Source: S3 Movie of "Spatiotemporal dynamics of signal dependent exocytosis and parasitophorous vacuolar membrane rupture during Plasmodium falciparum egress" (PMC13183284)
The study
The authors film living Plasmodium falciparum schizonts, the late stage in which daughter parasites (merozoites) form inside a vacuole within a human red blood cell, to study secretion from egress-related vesicles (exonemes), the parasitophorous vacuole membrane (PVM) and merozoite exit.

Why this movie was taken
To follow secretion and the PVM together in the same cells. Synchronised schizonts (44 h after invasion) were held for 4 h in compound 1, a reversible inhibitor of protein kinase G, which was washed off before imaging. Three rows, apparently three separate fields. Left: transmitted light (DIC). Middle (grey): PMX-SEP, an exoneme protease fused to a pH-sensitive GFP, dark in acidic vesicles and fluorescent at neutral pH. Right (magenta): EXP2-mRuby3, marking the PVM. One frame about every 30 s for about 30 min; clock printed in each panel. Lower white bar: 5 µm; the bar above the clock appears to be a progress bar.

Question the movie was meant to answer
After the inhibitor is removed, where and when does PMX-SEP signal appear, does the PVM change in shape or continuity, and how do any such changes relate in time to the state of the merozoites?

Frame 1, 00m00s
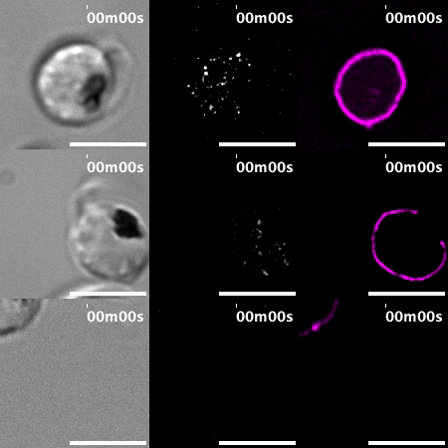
Each schizont is a nested system: merozoites around a haemozoin crystal, enclosed by the PVM, inside what remains of the red cell. In earlier work, cGMP-activated PKG triggers exoneme discharge into the vacuole. PMX activates SUB1, and SUB1 starts the proteolysis that leads to PVM breakdown and then red cell rupture. Compound 1 holds parasites just before this step, so washing it off should release them roughly together. PMX-SEP should brighten when exonemes open to a neutral space, while EXP2, a PVM pore protein, reports the membrane's continuity.

All three schizonts are still unruptured as far as they can be seen. In the first, EXP2 forms a closed ring around the packed parasites, with a pale strip of red cell to one side. In the second, EXP2 outlines most of the vacuole but is missing over the haemozoin; this may be a true opening, an EXP2-poor patch or membrane out of focus. Only an edge of the third lies in the field, with an EXP2 arc and no clear PMX-SEP.

Small PMX-SEP points already dot the first two schizonts. In the first they are about ten times denser over the merozoites than around the cell, so this is mainly parasite signal despite a few stray specks. In the study's companion movie, schizonts kept in compound 1 barely rise above such specks. Some exonemes have therefore probably opened already, although incompletely quenched vesicles could add to the signal, and the onset was not filmed.

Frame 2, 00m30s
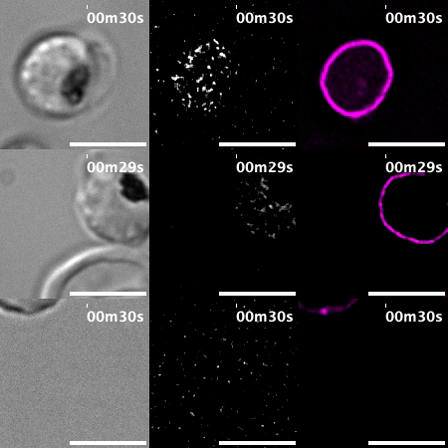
Both well-seen schizonts are still intact, and their PMX-SEP points look brighter and denser, some merging into short clusters over the merozoites. Exonemes fusing with the merozoite surface and meeting neutral pH would brighten this way, at many separate sites rather than as one burst. The change cannot be read as an onset, though: signal over the first schizont rises about two and a half times in 30 s, but specks in the surrounding medium double too, and they multiply in the empty third field. Much of the gain is therefore probably a shared change in background or display, laid over parasite signal that was already there.

The PVM has not responded. EXP2 still forms a closed ring in the first schizont, around merozoites that remain packed about the haemozoin. In the second, the EXP2-free stretch has moved with the cell and still lies beside the haemozoin, so it belongs to this schizont, though whether membrane is truly missing there remains open. Visible PMX-SEP thus precedes any PVM change in the first cell.

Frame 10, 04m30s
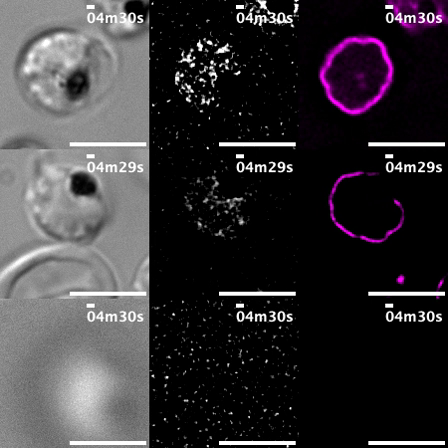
The PVM is starting to change shape before it visibly breaks. In the first schizont, a single dent beside the pale red-cell strip is followed by more dents around the rim, so EXP2 now forms a scalloped but still closed ring. The membrane is probably slackening and settling around individual merozoites, or being pushed by them as they separate; the grainier parasite mass and rounder haemozoin fit either. The red cell still encloses everything, so this precedes exit.

The second schizont's EXP2 outline also becomes wavier. Now fully in view, it keeps its gap beside the haemozoin with little widening, which argues against a rapidly spreading tear, though an EXP2-poor patch remains possible.

PMX-SEP stays punctate over the merozoites, without a sudden burst. Specks also multiply in cell-free medium, especially in the third field, but signal stays about ten times denser over the first parasites than around them, and more so in the second cell. Secreted protease is therefore probably present before the PVM scallops; when secretion began cannot be fixed, because the brightening so far is shared with the background. The third cell has left view.

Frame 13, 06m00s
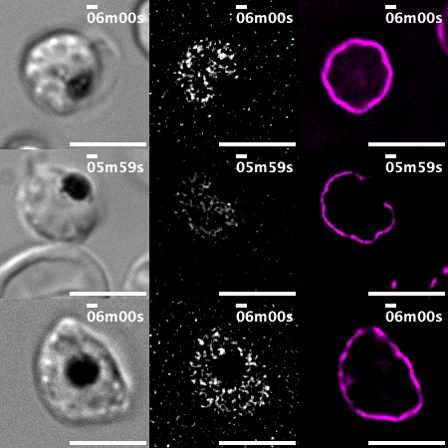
The first schizont is moving further toward egress, but its PVM still holds. Its merozoites now stand out as separate rounded bodies, the parasite mass is rounder, and the surrounding red cell has faded to a faint outline. The red cell may be losing haemoglobin or collapsing, though a small focus shift could contribute. EXP2 remains a continuous, gently scalloped ring, so merozoite separation is visible before PVM rupture.

In the second schizont, the EXP2 gap has barely widened, but its upper edge now hooks inward beside the haemozoin and a rim fold deepens. That fits a slack membrane with a stable discontinuity, not a tear in progress. PMX-SEP there is dimmer and more net-like, perhaps spread along merozoite surfaces.

A schizont is back in the third field, so its absence was probably drift and focus loss. Its angular EXP2 outline is uneven but largely closed. PMX-SEP clusters surround its haemozoin well above the background specks, so this signal is parasite-associated, but without a timed onset it does not date secretion.

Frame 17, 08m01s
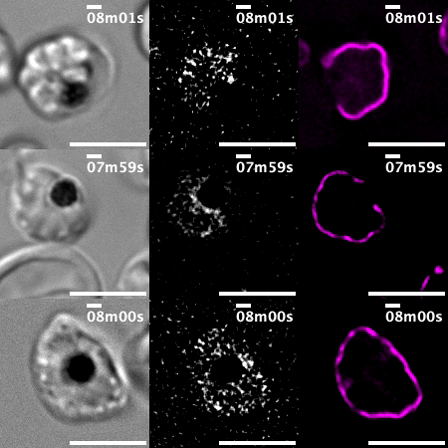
The first schizont's PVM has opened while the red cell around it still holds. Its rim first lost its scallops and became an almost smooth circle by 07m01s, then broke within one 30 s interval and was already open at 07m31s, so the earlier scalloping was not a one-way slackening that led straight to rupture. The vacuole did not swell as it rounded: its section at 07m01s is about 7% smaller than at 04m30s. Other work also finds rounding without swelling just before rupture (PMC11731718). The change is therefore probably a remodelling or tightening of the membrane, though drift could alter the outline. EXP2 now ends in two free edges on the side away from the pale red-cell strip, one thickened and perhaps curling. The gap persists with little widening, and merozoites fill it, now more sharply lobed. The red-cell outline remains, so this is PVM opening, not exit.

PMX-SEP was already over these merozoites and does not surge at the break, so its visible signal precedes opening, though its onset remains undated.

The second schizont's gap is stable; its PMX-SEP increasingly gathers along the parasites bordering the haemozoin. The third PVM remains largely closed, so the three are not progressing in step.

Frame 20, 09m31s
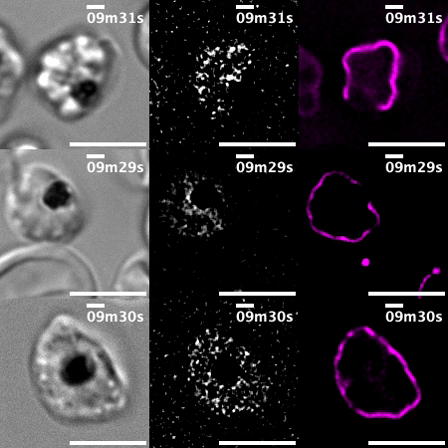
The first schizont's opened PVM is losing its rounded form and folding down around its merozoites. EXP2 changes from an arc to a boxy pouch within 30 s, then its sides bow inward by 09m31s. The left free edge now runs down the side that was open, so the gap faces the lower end near the haemozoin. The haemozoin has kept its place in the cluster, so the membrane has probably slid or recoiled over the parasites, although a different section through one three-dimensional hole could look similar. Merozoites at the lower end reach past the EXP2 edges, so some may already be outside the vacuole yet held by the red cell, whose faint outline now sits closer around them. They have not dispersed.

PMX-SEP forms somewhat coarser clusters on these merozoites, but no burst follows opening.

The second schizont's gap is stable, and the third's PVM still looks largely closed. Their haemozoin outlines become irregular, perhaps as crystals shift within the digestive vacuole or through focus change.

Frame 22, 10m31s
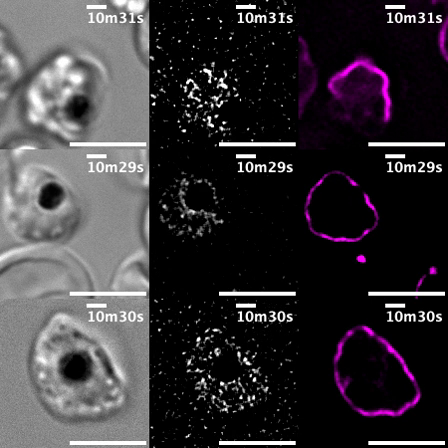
The first schizont's PVM keeps retracting over its merozoites, while the red cell still holds them. EXP2 is a pointed pouch at 10m01s, its left side still reaching under the cluster. By 10m31s that side has shortened, leaving a cap and one long flank. Faint EXP2 haze and rings over the lower merozoites may be membrane out of focus or fragments around them. Recoil of the free edge would expose parasites this way, though the cell also shifts and may have rolled. The pale red-cell rim remains and PMX-SEP stays clustered, so neither exit nor a new burst is seen.

The second schizont's EXP2 gap narrows steadily to a small break as its outline rounds. This weakens my earlier reading of a stable membrane opening: an EXP2-poor patch, local folding or haemozoin shadowing now seems likelier, although resealing or refocusing is possible. PMX-SEP now rings the haemozoin, which sits slightly further from the rim, suggesting parasite material lies between them.

The third PVM is unchanged and still closed.

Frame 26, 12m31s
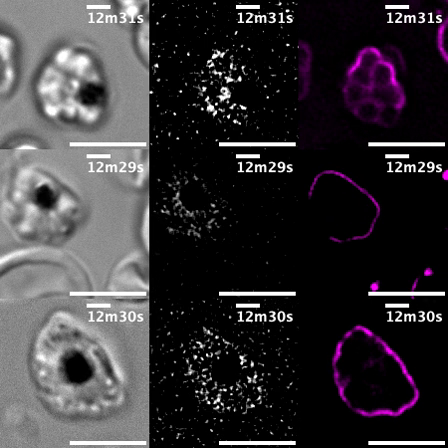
The second schizont's PVM has now opened, repeating the first's sequence: its EXP2 outline rounds into a near-perfect closed circle by 11m59s, then breaks within 30 s. Rounding again comes without visible growth, the section staying within about 2% from 10m29s, while EXP2 along the rim brightens by roughly 40% and then falls by half at the break. Membrane tightening and recoil would do this, although a shift of the imaged section could help. The break faces away from the haemozoin, so the earlier EXP2 gap beside it did not mark the rupture site and was probably not a hole. The merozoites become lobed as the membrane opens. PMX-SEP builds slightly during rounding, then drops by about a third within 30 s; that is too abrupt for bleaching, so secreted protease may be diluting into the red cell, though refocusing could contribute.

In the first schizont, the PVM cap dims and shortens as EXP2 rings appear around individual merozoites. PVM fragments are probably wrapping or clinging to them, although redistributed EXP2 is possible. The pale red-cell rim is clear until 12m01s. At 12m31s the cluster is compact, but a very faint EXP2 contour still runs outside the cap where the rim lay, so the red-cell membrane has probably drawn in rather than vanished. The merozoites have not dispersed.

The third PVM stays closed, with only gentle waviness.

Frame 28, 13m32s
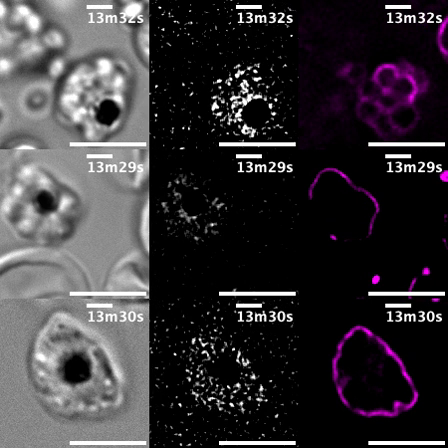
A neighbour of the first schizont has probably just exited. Its EXP2 arc at the field edge is replaced within 30 s by a spill of separate rounded bodies with faint EXP2 haze and rings, as expected if merozoites burst out with PVM remnants. The first schizont is displaced, probably pushed by this release, but its own merozoites stay clustered with the haemozoin inside a dark, smooth outline, so a surrounding membrane probably still holds them. EXP2 rings persist around several. Its PMX-SEP looks brighter around the haemozoin, but the crystal also sharpens, so rolling or refocusing could explain that rather than new secretion.

The second schizont's PVM opening extends: one free edge thins and shortens, leaving an EXP2 bead that may be a fragment or curled end, while the opposite flank dents inward over increasingly lobed merozoites. This repeats the first cell's slackening after rupture.

The third PVM remains closed but gains a sharp inward fold at one corner, without a sustained PMX-SEP rise.

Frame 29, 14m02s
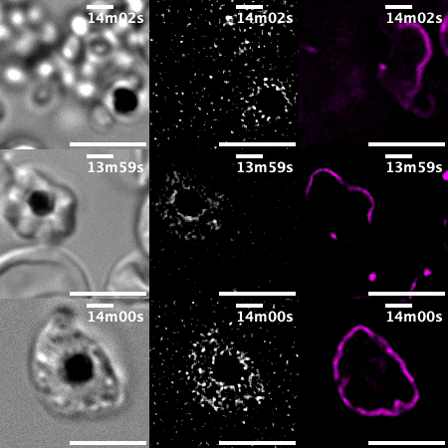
The first schizont has now ruptured, about six and a half minutes after its PVM opened. Within 30 s its smooth, dark enclosing outline is gone and bright merozoites lie scattered beyond it, leaving the haemozoin in a small residual body. PVM opening and exit are therefore separate steps, with the red-cell membrane probably the final barrier; earlier work puts this interval at about six minutes on average (PMC11731718). The EXP2 rings give way to a long, folded sheet ending near the haemozoin, plus one small ring, as if PVM wrapped among the merozoites unfurled and stayed behind. PMX-SEP disperses with the parasites, leaving a sparse halo around the haemozoin; no secretion burst accompanies rupture.

The second schizont remains contained, but its PVM slackens further: the dent deepens into a notch as its merozoites become more lobed. PMX-SEP stays around the haemozoin.

The third PVM is still closed, its fold persisting. PMX-SEP looks denser around its haemozoin, possibly early secretion or refocusing; a small bump at the upper tip could be a red-cell bleb or an outside body.

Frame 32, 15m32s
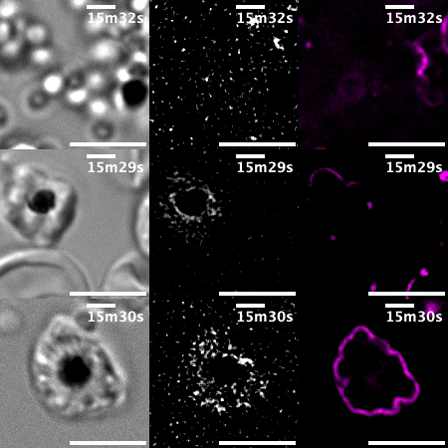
The second schizont is dismantling its opened PVM while the red cell still holds its merozoites. Its EXP2 flank thins, then is lost between 14m59s and 15m29s, leaving a faint cap and an isolated bead near the former free edge. Fragmentation or vesiculation would do this, although part of the sheet may have tilted out of focus. PMX-SEP persists, more clearly ringing the haemozoin, without a surge.

In the first field, exit is complete: separate merozoites shift around the haemozoin, and the PVM sheet shrinks to a short, crumpled strip beside it. The PMX-SEP halo vanishes within 30 s of rupture, probably as labelled merozoites leave or secreted protease dilutes. A clump appearing near the strip at 15m32s could be attached parasite material.

The third PVM becomes more scalloped but stays closed, resembling the first cell's pre-rupture stage. A bright PMX-SEP cluster beside its haemozoin persists from 14m30s, so local secretion is plausible, but the cell-wide signal does not rise. The tip bump slides along the rim, making an outside body likelier than a bleb.

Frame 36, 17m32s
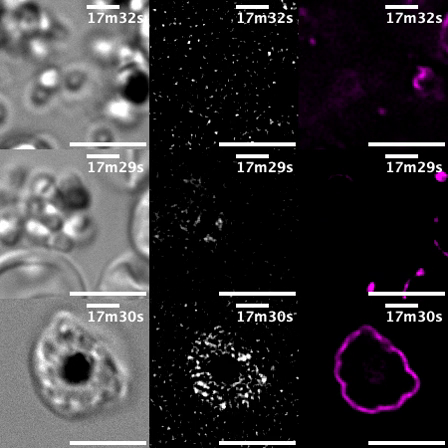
The second schizont has now ruptured, about five minutes after its PVM opened, so both followed cells separate PVM breakdown from exit by several minutes. Its taut, angular outline persists until 16m29s. By 16m59s the merozoites have become a compact rosette around the haemozoin, probably as the red-cell membrane gives way or collapses onto them. By 17m29s they separate, with the haemozoin displaced to the side. The first cell also compacted before exit. The second's EXP2 beads fade beforehand and its cap is nearly gone. PMX-SEP dims and loses its ring around the haemozoin as the parasites rearrange, again without a burst.

In the first field, the EXP2 sheet curls into a small hook beside the haemozoin, as a free membrane remnant might, and its PMX-SEP clump fades.

The third PVM stays closed and its deep corner fold relaxes, possibly early rounding. PMX-SEP clusters grow somewhat coarser around the haemozoin, but the bright one I called persistent fades and returns, weakening local secretion. The tip bump disappears, supporting an outside body.

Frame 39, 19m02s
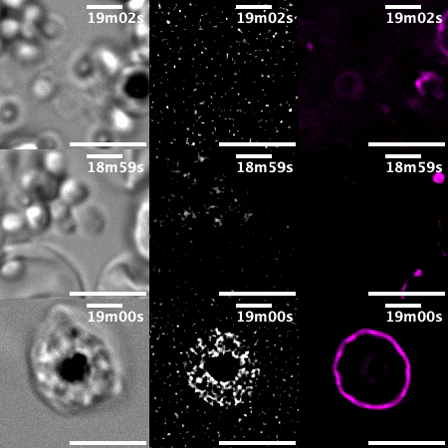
The third schizont is now entering the rounded stage that preceded PVM rupture in the other two. Its EXP2 outline loses the corner bulge by 18m30s and becomes a nearly smooth, closed circle by 19m00s. The red cell keeps its pointed tip, so the vacuole is rounding independently of its host. It rounds without visible swelling, since its section shrinks by about 6% over the last 90 s while EXP2 along the rim brightens by about a quarter, as in the second cell; the membrane is probably tightening or remodelling. PMX-SEP clusters join into a denser net with dark, merozoite-sized spaces, close around the haemozoin. Its signal over the parasites rises by nearly half while the surrounding specks stay level, so the gain is confined to the cell: exonemes may be discharging, with protease gathering between or on merozoites before the PVM opens. Refocusing could still contribute, because EXP2 brightens too.

In the second field, exit continues as slow loosening rather than an explosive scatter. Merozoites shift around the haemozoin and several separate at the edge, while dim PMX-SEP patches spread with them and the EXP2 cap is essentially gone. The first field's PVM remnant only flexes beside its haemozoin.

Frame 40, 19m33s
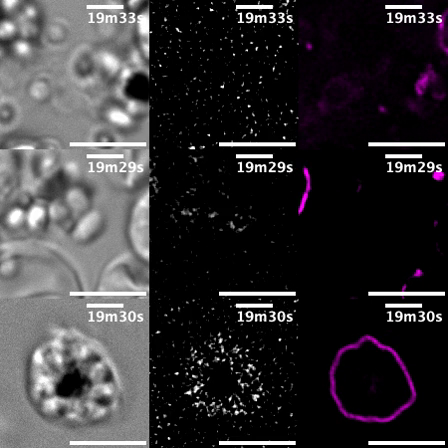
The third schizont's PVM abruptly loses its smooth circle and has probably just ruptured outside the imaged section. Within 30 s EXP2 becomes angular, with a peak toward the red cell's former tip and a corner on one flank, and its rim dims by about 30%, although the ring in this plane stays closed. The section widens by about 12%, the red cell's tip flattens, and the vacuole nearly fills its host. The merozoites become more sharply lobed, and PMX-SEP falls by half, from a dense net to scattered points around the haemozoin. In the second cell, rounding also ended within one frame interval with a dimmer rim, sharper merozoites and less PMX-SEP, as the PVM opened. Release of tension would slacken the outline, and secreted protease could dilute into the red cell. No break is seen here, however, so a roll of the cell or a change of focal plane could produce much of this.

In the second field, merozoites keep loosening and one turns to show its oval profile with a PMX-SEP patch over it, so some signal leaves with the parasites. An EXP2 strip newly at the field edge may be a PVM remnant or a neighbour's membrane. The first field's remnant blurs without clear change.

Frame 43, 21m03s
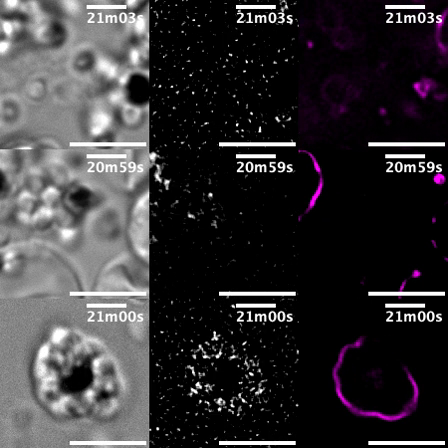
The third schizont's PVM opening is now visible, so all three followed cells lose PVM continuity while the red cell still encloses the merozoites. EXP2 stays closed and angular in this section through 20m30s, then by 21m00s about a fifth of the ring is missing between the former peak and the flank corner. One free edge hooks slightly, the other tapers, and the remaining rim turns wavy, as slackening after rupture would produce. The smooth circle was lost about 90 s before the gap appeared. Either the PVM broke then above or below this plane and the gap has since spread or turned into view, or a slackened membrane gave way only now. The steady shape and dim PMX-SEP in between fit the first slightly better. PMX-SEP was already clustered around its haemozoin and does not surge when the gap appears.

In the second field, the EXP2 strip grows into a curved arc with bright PMX-SEP clusters along its inner side, so it is probably a neighbour's PVM, not a remnant. Released merozoites stay loosely gathered beside the residual haemozoin. The first field's PVM remnant crumples into a compact, loop-like knot.

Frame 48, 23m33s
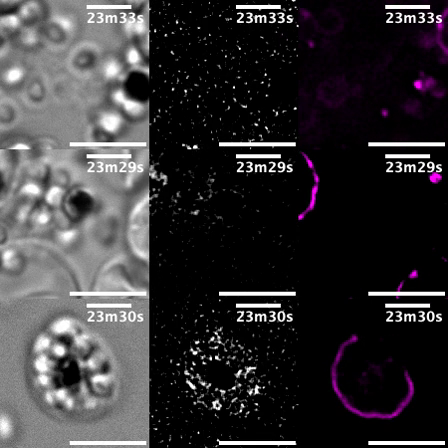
The third schizont's PVM has stopped retracting for now, while the red cell around it changes. The EXP2 gap keeps about the same span for 2.5 minutes, and the wavy remaining rim smooths, with a small thickening on one free edge that may be curled membrane. Between 23m00s and 23m30s the angular cell becomes a smooth oval, with sharply lobed merozoites inside a faint rim. The red cell has probably rounded as its cytoskeleton weakens or its contents mix with the vacuole's, although rolling or refocusing could contribute. It still contains the merozoites.

PMX-SEP regains a denser net around the haemozoin, rising by about 40% between 21m00s and 23m00s while the surrounding specks stay level, then easing back. It does not regain its level at 19m00s. Continued secretion is possible, but EXP2 dims over the same time and the merozoites are moving, so rearrangement or a shift of focus is equally plausible.

In the second field, the neighbour's EXP2 arc becomes beaded, possibly early fragmentation or merozoites pressing on it, while freed merozoites jostle without dispersing. The first field's PVM knot condenses into a bright bead with dim lobes.

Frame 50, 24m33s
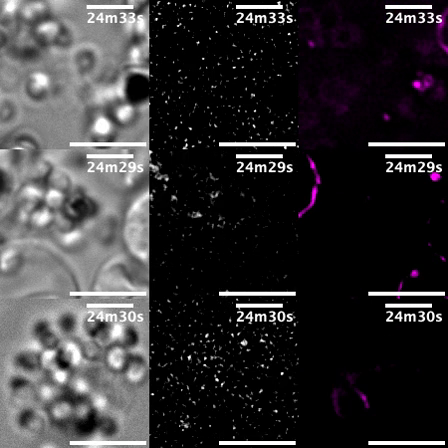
The third schizont has now ruptured, about three and a half minutes after its PVM gap came into view and about five after its vacuole abruptly lost its round shape. All three followed cells thus separate PVM opening from exit by minutes; the other two took about six and a half and five. By 24m00s its smooth oval rim gives way to a lobed rosette around the haemozoin, while EXP2 dims into an open, angular trough with a small loop at one free edge, probably curling membrane. The red-cell membrane may be settling onto the merozoites as it weakens. Within the next 30 s they scatter as separate bodies over a much wider area, a faster dispersal than the second cell's slow loosening.

EXP2 shrinks to two short strips among the lower merozoites, probably collapsed PVM remnants. PMX-SEP still rings the haemozoin at 24m00s, then drops to scattered specks, as if labelled merozoites and secreted protease disperse; no burst accompanies exit.

The second field's neighbouring PVM arc stays unbroken, so its beading has not led to fragmentation.

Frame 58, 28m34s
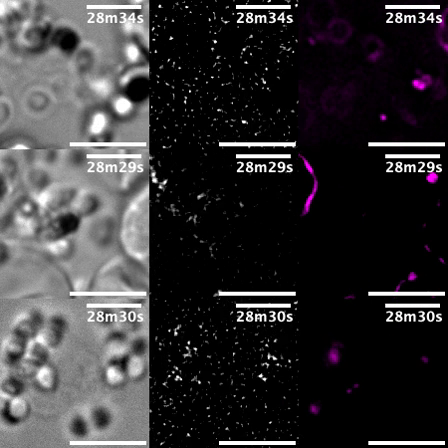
The third schizont's PVM remnant rolls up and condenses after the merozoites leave. By 25m00s EXP2 forms one long, wavy strip threading between the freed parasites, so the two short strips seen at rupture were probably parts of one sheet that unfurled. Between 26m00s and 26m30s it parts into a ring and a short rod, which shrink to dim beads by 28m00s. Free membrane would curl and vesiculate this way, as in the first field, although one end may have wrapped a merozoite or tilted out of focus.

The merozoites separate into two main clumps and a pair rather than dispersing singly. PMX-SEP clusters now sit over both clumps, correcting my impression that it mostly dispersed at exit: some probably remains on the merozoites.

In the second field, merozoites still cling around a more compact haemozoin, and the neighbour's PVM arc remains unbroken. In the first, faint EXP2 rings persist around some bodies, while the knot changes little.

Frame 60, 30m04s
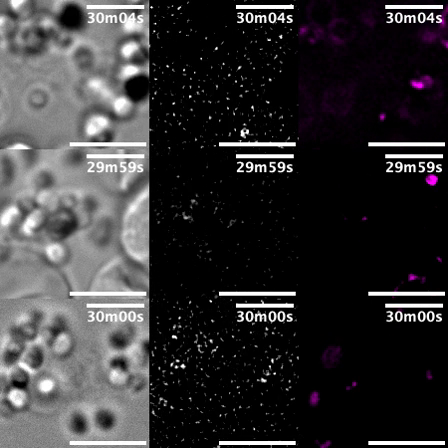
The second field's neighbour has disappeared from view. Its EXP2 arc is still unbroken at 28m59s, but a minute later the arc and the PMX-SEP clusters beside it are both gone. Loss of its PVM, egress, or movement out of the section could each explain this. Nearby red cells keep their places, so whole-field drift is unlikely, though the neighbour itself may have moved. The bright, rounded merozoites left of the haemozoin do not show its egress: similar bodies lay there beforehand, so they are probably the second cell's own, turning. PMX-SEP on that cluster is also dimmer, so a small change of focus may contribute.

In the third field, merozoites remain in clumps, with one rearranging as its members turn and separate. PMX-SEP clusters stay with them, supporting some retention after exit. An EXP2 bead over the larger clump fades to a diffuse patch, probably as remnant membrane disperses or leaves focus. The first field's PVM knot barely changes.

Overall, all three followed cells had visible PMX-SEP before their PVM opened and opened the PVM minutes before exit. Exoneme discharge itself was never clearly timed.

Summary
*P. falciparum* merozoites leave through two nested barriers, the PVM and then the red-cell membrane. In earlier work, PKG triggers exoneme discharge, and PMX then activates SUB1, leading to breakdown of both. After inhibitor washout, the three followed schizonts went through these steps out of phase. The first cell's PVM scalloped by 04m30s, rounded by 07m01s, opened by 07m31s and folded down over its merozoites; exit followed by 14m02s. The second cell's PVM rounded at 11m59s, opened by 12m29s and shed fragments; its merozoites loosened by 17m29s. The third cell's PVM rounded at 19m00s, abruptly slackened by 19m30s, probably as it broke outside the imaged section, and showed a gap by 21m00s; its merozoites exited by about 24m30s. Rounding came without visible swelling: the vacuole's section stayed level or shrank by 6–7%, as in other work (PMC11731718). In all three, merozoites became more sharply lobed around PVM opening and compacted before release, while the red cell still held them. EXP2-labelled remnants then shrank, or curled and condensed into strips or beads. PMX-SEP lay over the parasites before each PVM opened, without a burst at opening or exit.

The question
The movie answers the question partly. PMX-SEP appears as points and clusters over the merozoites and around the haemozoin, before PVM opening (00m00s, and 05m00s in the third field). It is several times denser there than in the medium, whereas schizonts kept in compound 1 in the companion movie barely exceed their background. Secretion had therefore probably begun before filming. Its onset is not seen, and much of the early brightening is shared with cell-free specks. In the second and third cells the signal builds as the PVM rounds and falls by a third to a half when the vacuole slackens or opens; protease dilution or focus could explain this. The PVM answer is clear: EXP2 changes shape, then visibly loses continuity (07m31s, 12m29s, 21m00s), while merozoites are still contained. Exit follows after about 6.5, 5 and 3.5 min (14m02s, 17m29s, 24m30s), or 5 min for the third if its PVM broke at 19m30s. The order is visible PMX-SEP, PVM opening, then exit; causation is untested.

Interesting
1. The PVM opens as one visible gap after rounding, and its remnant folds or curls. Local weakening under tension, then recoil, could explain this. I am fairly confident of the pattern, which the study's faster companion movies also show, but not the cause, since single planes could hide other holes. Fast volumetric imaging with a second PVM marker, with and without SUB1 inhibition, would test it and date the third cell's rupture.

2. The second schizont's EXP2 gap beside the haemozoin nearly closed before the membrane opened on the opposite side, and EXP2 spans the old gap region at 13m59s. An EXP2-poor PVM domain is possible; confidence is low because haemozoin may mask signal. A lumenal vacuole reporter plus a lipid or second PVM protein marker would separate domain, hole and shadow.

3. PMX-SEP clusters stay over some freed merozoites in the third field (28m34s), suggesting secreted protease clings to their surface or some exoneme content remains undischarged. Confidence is low to moderate, given background specks. Acidifying the medium would quench exposed SEP selectively; immuno-electron microscopy would locate the protein.

